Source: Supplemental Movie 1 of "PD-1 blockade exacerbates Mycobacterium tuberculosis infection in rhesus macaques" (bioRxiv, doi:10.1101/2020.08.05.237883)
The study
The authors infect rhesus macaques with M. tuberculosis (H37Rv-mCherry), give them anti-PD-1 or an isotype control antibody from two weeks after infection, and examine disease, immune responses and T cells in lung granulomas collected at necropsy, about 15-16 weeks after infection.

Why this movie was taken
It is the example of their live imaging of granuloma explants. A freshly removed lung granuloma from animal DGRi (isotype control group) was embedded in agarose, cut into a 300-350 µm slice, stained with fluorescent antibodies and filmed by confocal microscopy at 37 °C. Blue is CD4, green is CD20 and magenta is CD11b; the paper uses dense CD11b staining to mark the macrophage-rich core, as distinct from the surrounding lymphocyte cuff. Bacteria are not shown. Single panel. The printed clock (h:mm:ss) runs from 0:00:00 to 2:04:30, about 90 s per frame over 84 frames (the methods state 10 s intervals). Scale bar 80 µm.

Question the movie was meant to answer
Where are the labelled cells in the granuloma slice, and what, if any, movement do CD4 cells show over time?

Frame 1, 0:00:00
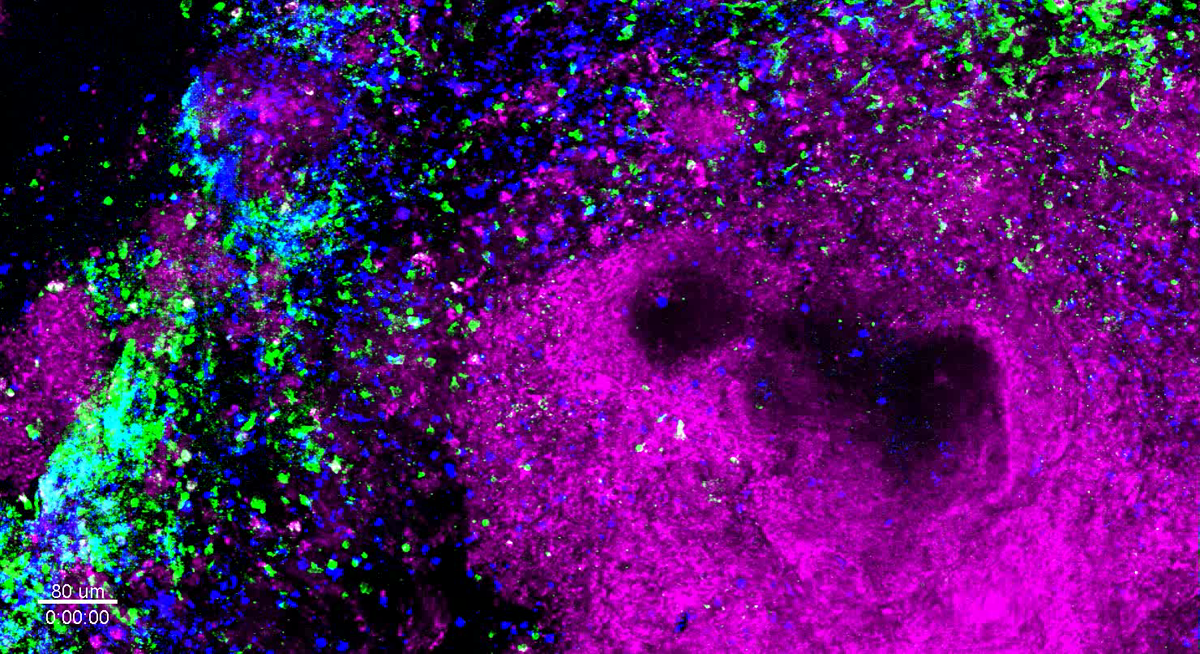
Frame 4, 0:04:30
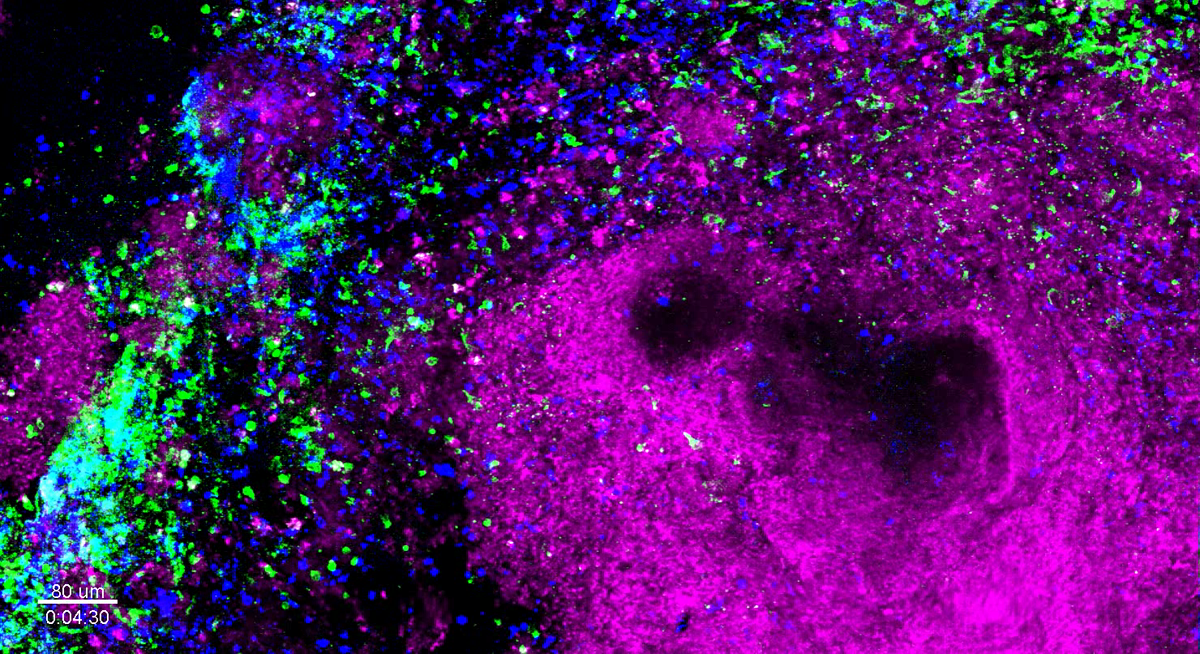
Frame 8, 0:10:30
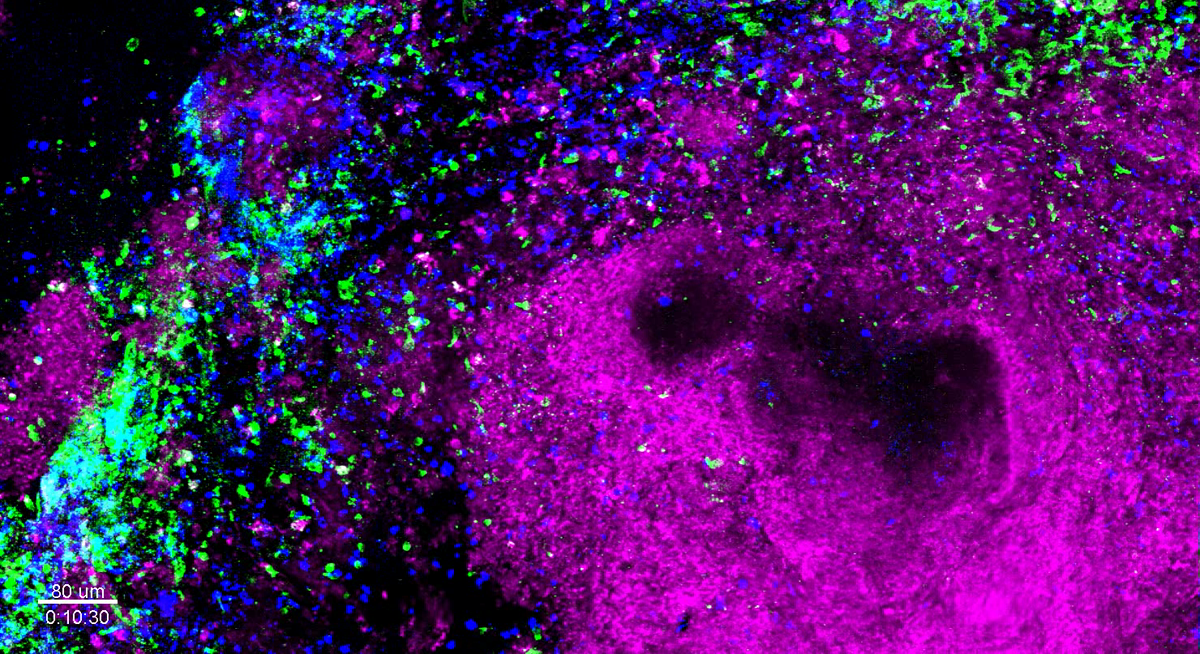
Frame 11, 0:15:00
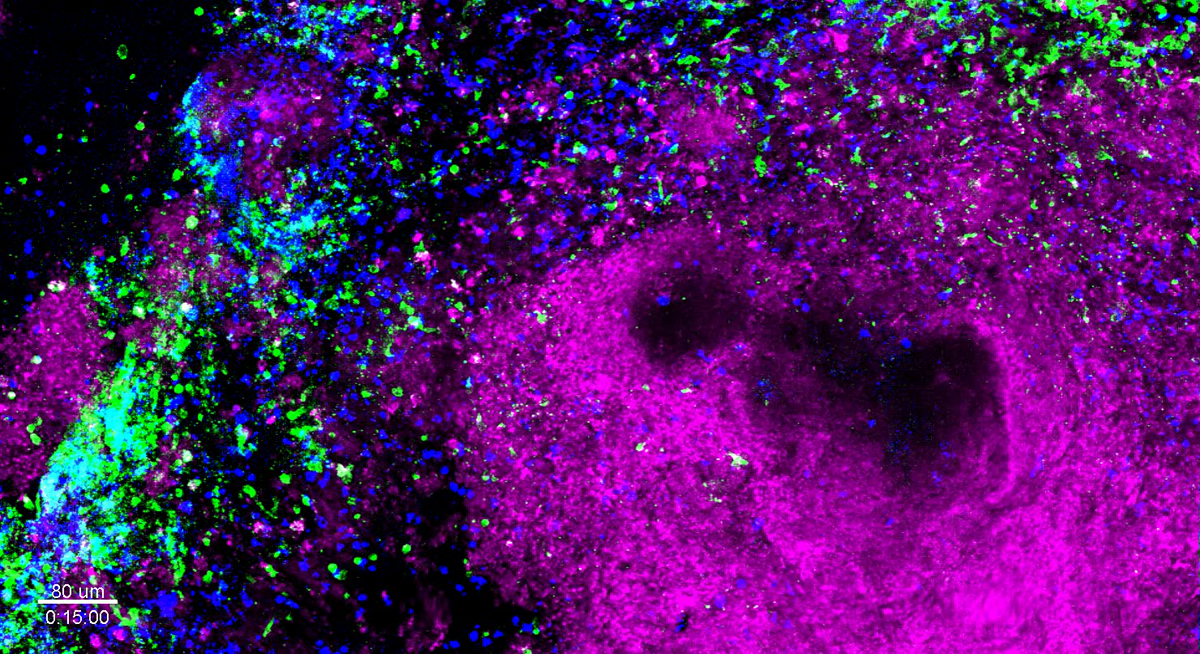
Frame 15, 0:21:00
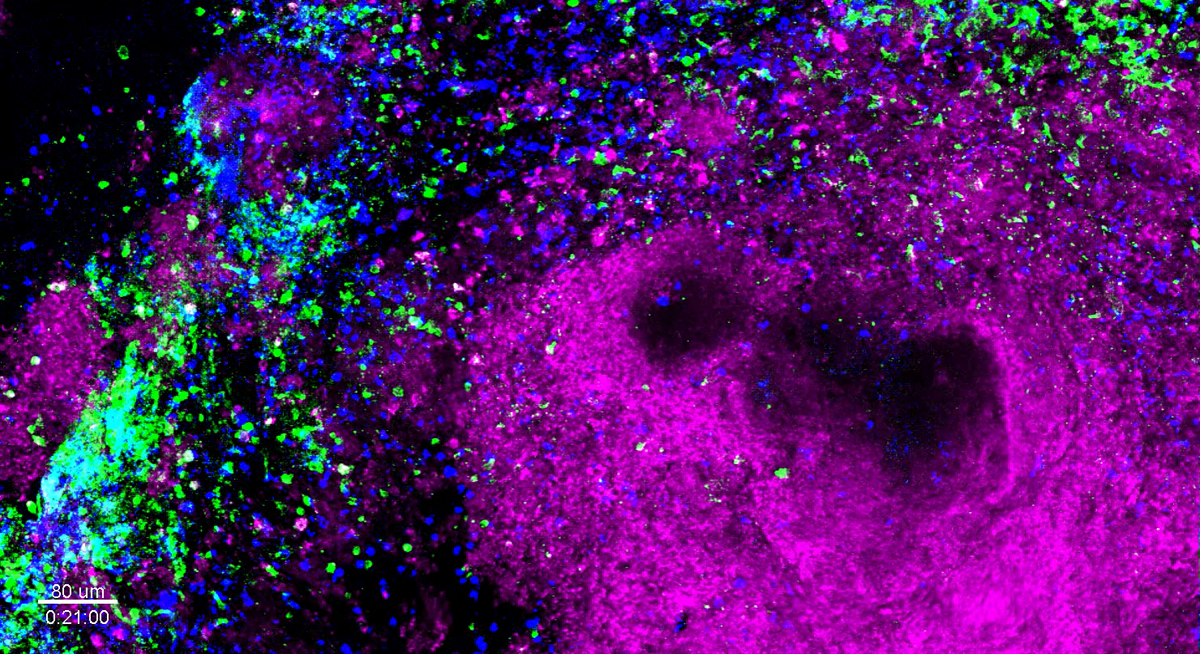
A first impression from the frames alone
CD4 cells are more mobile inside the core than in the cuff. If antigen recognition on infected macrophages stopped CD4 cells, the core should hold the still ones. The reverse is seen. About three quarters of cuff CD4 bodies still cover their starting spot after 15 minutes, against about half in the core and hollows, and the clearest long CD4 runs (30-100 µm) are in the core. This may mean that core macrophages display little antigen, that CD4 cells in the core are not specific for it, or that the cuff is the adhesive or antigen-presenting zone. Crowding and CD4-expressing myeloid cells could inflate cuff stillness, so the direction of the difference is more secure than its size.

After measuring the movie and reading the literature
No secure core-cuff difference in CD4 movement
In one tuberculosis granuloma slice, CD4 cells look a little less often still in the macrophage core than in the crowded cuff, but most of the gap goes once chance overlap with neighbouring cells is removed; only the hollows inside the core keep a hint of freer movement.

A tuberculosis granuloma holds most lymphocytes in a cuff around a macrophage core. If core macrophages presented antigen strongly, CD4 cells there should stop. The first reader saw the reverse. This is one slice in 2D, without CD3, antigen or TCR readout and with no second movie, so the cause cannot be tested.

I removed the magenta contribution to blue and repeated the measure. After 15 minutes 75% of cuff and 69% of core-and-hollow spots were still covered: the direction is there, but the gap is 6 points, not 25. In a crowded cuff a departed cell is readily replaced by a neighbour; chance coverage is 0.25 in cuff and 0.11 in core wall. After correction the values are 0.663 (23,366 detections) and 0.643 (4,355), a difference of 0.02 [-0.04 to 0.07]. In 12-minute track windows, 21% of 4,872 in cuff and 19% of 946 in core and hollows moved 6 um or more. The test does find motility: 75% of 187 windows in the agarose margin.

Several results lean the other way. Bright cells keep a core-and-hollow excess of 0.080 [0.001-0.160], carried by the hollows (0.49 against 0.66 in cuff), while dim cells reverse it. Runs of 20 um or more are commoner in core tracks (39 of 467) than cuff tracks (128 of 2,290); for 30 um or more the difference is not significant (9 against 30, p=0.28). Core-wall detections more often sit on rarely occupied sites. One bias works in their favour: the same cuff cells pasted on core wall fell from 0.71 to 0.53-0.65 in corrected stillness, and on hollow to 0.61-0.68. Thus the core background makes cells look more mobile, but it does not fully account for bright hollow cells.

The best reading is that the reported gap is mainly crowding plus background, with no secure excess in the macrophage wall and a weak possibility in the hollows. Mobility varies more within the cuff (13-44%) than between zones. That loose space explains this is inference.

The source paper classifies tracks per whole granuloma and does not plot speed by zone. Its overlays of an apparently identical granuloma show motile tracks in cuff, margins and some in core (Fig. 6b; Supplemental Fig. 5b), judged by eye. Its example has 76.7% steadily moving tracks, so my 2D measure may undercount motion. The nearest paper opened, PMC3145794, describes CD4 cells moving through mouse granulomas with little arrest. PMC7855029 cites movement limited by space. The antigen interpretation is not supported by this movie, though it is not disproved.

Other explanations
1) Only the hollows hold more motile CD4 cells (about 25%). For: bright cells 0.49 vs 0.66, difference 0.178 [0.045-0.375]; the hollow injection bias (0.68-0.61 from 0.71) is smaller than that gap. Against: one of three intensity bands, chosen afterwards; dim cells reverse (0.74 vs 0.67); 12-min movement 0.24 [0.17-0.33] of 228 windows overlaps cuff 0.21; speckle; 22-24 blocks.
2) CD4 cells are more mobile throughout the core, including the wall (about 10%). For: runs >=20 um 39/467 vs 128/2,290 tracks; occupancy; bright core+hollow difference just above zero. Against: core wall alone 0.013 [-0.052 to 0.077]; 12-min movement 0.167 vs 0.214; crowding may cut long cuff tracks short (inference); the core background lowers apparent stillness.
3) Low antigen display, non-specific cells, or an adhesive cuff as cause: untested, no antigen, MHC-II or TCR signal here.
4) CD4-positive myeloid or dead cells inflate cuff stillness: untested. Sites occupied >70% of 2 h are 0.54 in both left cuff and core wall.

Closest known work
Nearest opened: PMC3145794 (passages), summarising Egen 2011 (itself not opened): CD4 cells, specific or not, move vigorously through mouse mycobacterial granulomas and few arrest, read as limited antigen. Same: motile CD4 cells in granulomas. Differs: mouse, TCR-transgenic cells, no core/cuff comparison in the passages.
PMC7855029 (passage opened): modelling plus macaque images; says T cells are motile but limited by space, moving mostly at granuloma borders. Differs: no live core-cuff measurement.
PMC8699651 (opened): only citations matched.
PMC2413420 (abstract only): infected macrophages are poor presenters; no motility.
Left as new: no zone-wise CD4 motility in live macaque granuloma was found, but the difference claimed is not secure here.

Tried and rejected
Drift and bleaching: too small. Intensity bands, radii, lags, isolated cells: core wall usually lies within the cuff range, but for bright cells it is just below all three cuff zones (0.61 vs 0.62-0.71); my first draft said no setting did this, which was wrong. First injection test mixed native and pasted cells and seemed to show no bias; scoring pasted cells alone shows a bias toward apparent mobility, so that conclusion is withdrawn. Time-shuffled linking: 0 runs >=30 um in any zone. Long-run identity: the core-wall runs shown as pictures (5 of 7) follow blue-over-magenta bodies, so core CD4 runs do exist; the most conspicuous core traveller in frames 1-21 is green-white, not clean CD4. A 99-um cuff run left its picture crop and could not be verified. Excluding it does not alter the 12-min window result materially (inference).

